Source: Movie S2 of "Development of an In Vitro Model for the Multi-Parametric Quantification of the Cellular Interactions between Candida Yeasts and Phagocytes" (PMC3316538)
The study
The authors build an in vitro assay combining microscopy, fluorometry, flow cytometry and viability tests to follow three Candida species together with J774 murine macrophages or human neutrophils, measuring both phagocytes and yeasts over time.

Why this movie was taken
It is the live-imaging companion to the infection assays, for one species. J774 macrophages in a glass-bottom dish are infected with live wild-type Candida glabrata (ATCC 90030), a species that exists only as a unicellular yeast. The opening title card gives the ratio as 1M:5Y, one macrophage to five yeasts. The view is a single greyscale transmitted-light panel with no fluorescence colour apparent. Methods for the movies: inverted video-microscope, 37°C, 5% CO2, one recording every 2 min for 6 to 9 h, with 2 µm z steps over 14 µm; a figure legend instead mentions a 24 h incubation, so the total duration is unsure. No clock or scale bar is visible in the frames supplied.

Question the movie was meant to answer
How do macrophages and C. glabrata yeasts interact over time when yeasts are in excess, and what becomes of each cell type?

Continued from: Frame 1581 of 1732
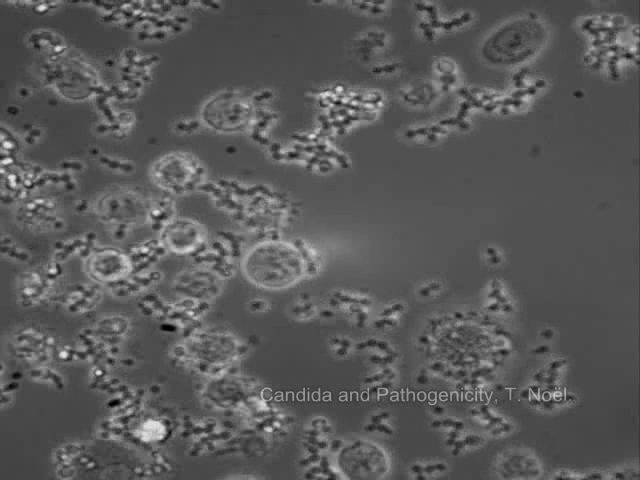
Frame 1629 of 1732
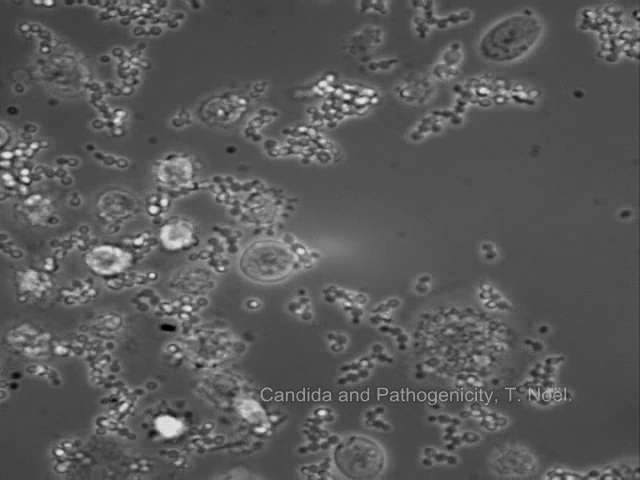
Another macrophage above the cluster, bordered by *C. glabrata* chains, seems to be failing. It starts round with a clear rim, then becomes smaller, coarse and nearly rimless while free yeasts keep the same contrast, so focus does not explain the change. Membrane failure or heavy blebbing would fit; because coarsening has reversed before, its death remains probable rather than shown.

Of the two smooth cluster domes, one tightens and brightens while nearby yeast chains still look dark, so some real contraction is likely. The last brightening, when yeasts brighten too, is mainly focus. The coarse macrophage below the cluster regains no rim, which favours failure. The dense ball below it slides sideways without spreading or extending membrane, as a loosely attached dead body would.

Yeasts beside the large smooth macrophage brighten like free ones and still lie outside its main rim: they are whole, but its grip has not become clear uptake. Chains turn slightly, with no clear growth or bursting out.

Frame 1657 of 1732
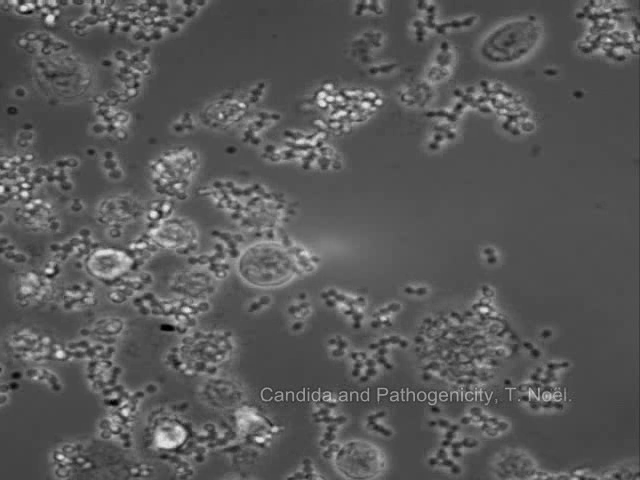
More macrophages are losing their compact, dense state, and the two smooth cluster domes now part ways. Within a few minutes, about two recordings, one pales and broadens from a tight bright body into a granular, faint-rimmed one, while its partner keeps a bright, sharp rim. Focus alone cannot explain that difference, so the paling cell is probably relaxing its cortex, taking in water or leaking cytoplasm. The bright macrophage just above them also enlarges and turns coarse and rimless, covered in round bodies that may be blebs or adherent yeasts; it blebbed and smoothed once before. Either change could still reverse, so death is unproven.

The dense ball below the cluster loses some of its solid brightness without spreading. Secondary necrosis could cause this in a condensed dead cell, but a small focus shift, which also darkens some yeasts, may contribute.

The large smooth macrophage stays intact, its yeasts still outside the main rim, and the hunter is inert. *C. glabrata* chains bend and drift as connected units, with no clear budding or bursting out.

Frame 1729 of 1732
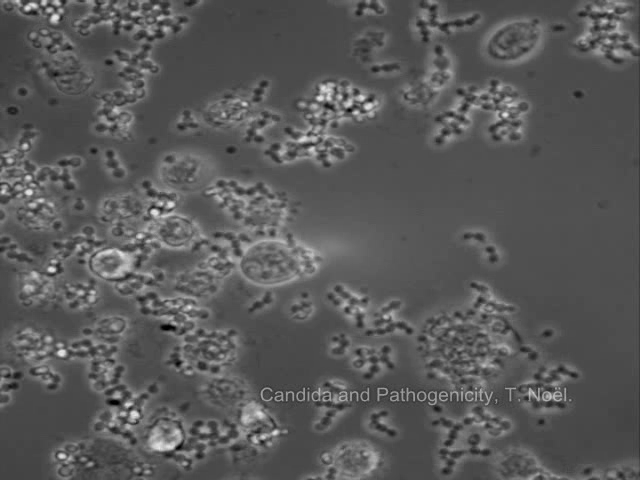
Lysis completes in the macrophage above the cluster. It stays bright and covered in round bodies at first, then quickly flattens to a granular core inside a smooth, pale balloon, which persists. Its plasma membrane has probably failed, letting water in and cytoplasm out. Most of those round bodies vanish without yeasts spilling nearby, so they were blebs rather than adherent *C. glabrata*. Like two earlier lysed cells, this one had blebbed and smoothed before it failed.

The paling cluster dome contracts again into a smaller, rimmed body, so its broadening was not final lysis. A rimmed macrophage at the lower edge turns coarse and lumpy, which is blebbing or early failure. The large smooth macrophage stays intact, yeasts still at its blunt tip without clear engulfment.

In the open gap, a yeast pair that has sat undisturbed for a long time is met by another, and they lie in a short row in the last recordings. This again shows that rows can form by meeting as well as by budding, though lasting attachment isn't shown. By the end, many macrophages look lost and yeasts remain abundant, but what killed the macrophages stays unproven.

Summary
J774 macrophages kill yeasts by wrapping actin-driven membrane around them and digesting them in phagosomes. *C. glabrata* wins if it buds faster than it is taken up, or survives inside. No clock is shown, so times are frame numbers. About 207 separate recordings are each repeated for some eight frames; at 2 min apart they span nearly 7 h.

By frame 145, macrophages were dividing while yeasts settled, drifted in and budded. From about 157 to 833 the yeasts mainly gathered: singles and short chains met and locked into clumps, leaving the open gap almost empty. Around 357–637, uptake rose unevenly: one large macrophage reached toward a clump and probably engulfed some, while other contacts failed. Spread macrophages increasingly rounded. Losses began around 637–833 and spread after 1153. Some cells condensed into bright balls; others lost their rims, ballooned or exposed a probable nucleus (1301, 1513, 1729). The large hunter failed by about 1237.

Budding was visible but slow and uneven: an isolated pair budded at about 604–640, one single yeast only after about 1100, and others not at all. At matching focus, bright yeast-sized bodies outside macrophages increased about 1.5-fold between 489 and 1576, probably an underestimate where clumps pile up. A few macrophages still kept smooth rims at the end.

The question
The movie answers this partly. With yeasts in excess, macrophages contact and probably engulf some *C. glabrata* (357, 637), but uptake does not contain them. Some yeasts stay at macrophage margins for long periods without clear engulfment (1513–1729). Yeasts persist, clump and slowly multiply, mostly outside. Many macrophages round up, then condense or lyse (1237–1729), although several survive.

The movie doesn't show whether engulfed yeasts die, rest or bud. Nor does it show that yeasts kill macrophages: no uninfected control appears, and no yeast was seen bursting out. In the companion *C. lusitaniae* movie, with two yeasts per macrophage, most macrophages still have intact outlines in the last frames, but species and ratio both differ. Without a viability dye, many individual deaths remain probable.

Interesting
1. Violent blebbing subsided, but the smoothing did not last. Three macrophages that blebbed and then smoothed (between about 850 and 1190) later lysed (by 1252, 1516 and 1699), two of them roughly 1–1.5 h after smoothing if recordings are 2 min apart. The quiet stage may be a late step toward death, when the cortex weakens or energy runs low, rather than rescue. I am confident of the sequence in these cells, not its cause. Imaging labelled actin with propidium iodide and annexin V would show when each cell commits.

2. Macrophages ballooned and lysed without visible yeast release (1301, 1513, 1729). In human macrophages, *C. glabrata* bursts out only after 2–3 days, from heavily loaded cells (PMC12977481), so these earlier deaths probably have another cause, such as pyroptosis or nutrient loss; competition with *C. albicans* for nutrients triggers inflammasome responses in other work (PMC7433900). Lysis is fairly sure in the clearest cells, its cause unknown. Gasdermin D-deficient macrophages, added glucose, killed yeasts and uninfected controls under the same illumination would test this.

3. Clumps grew largely by meeting. Loose yeasts, chains and whole groups joined and stayed together (about 157–833), and two pairs met again at the end (1720–1729). Adhesins might stabilise such contacts, though drift and weak surface attraction could also do it. I am sure they met and many stayed, unsure what held them. Two differently labelled strains, with and without EPA adhesins, under gentle flow would separate adhesion from budding.

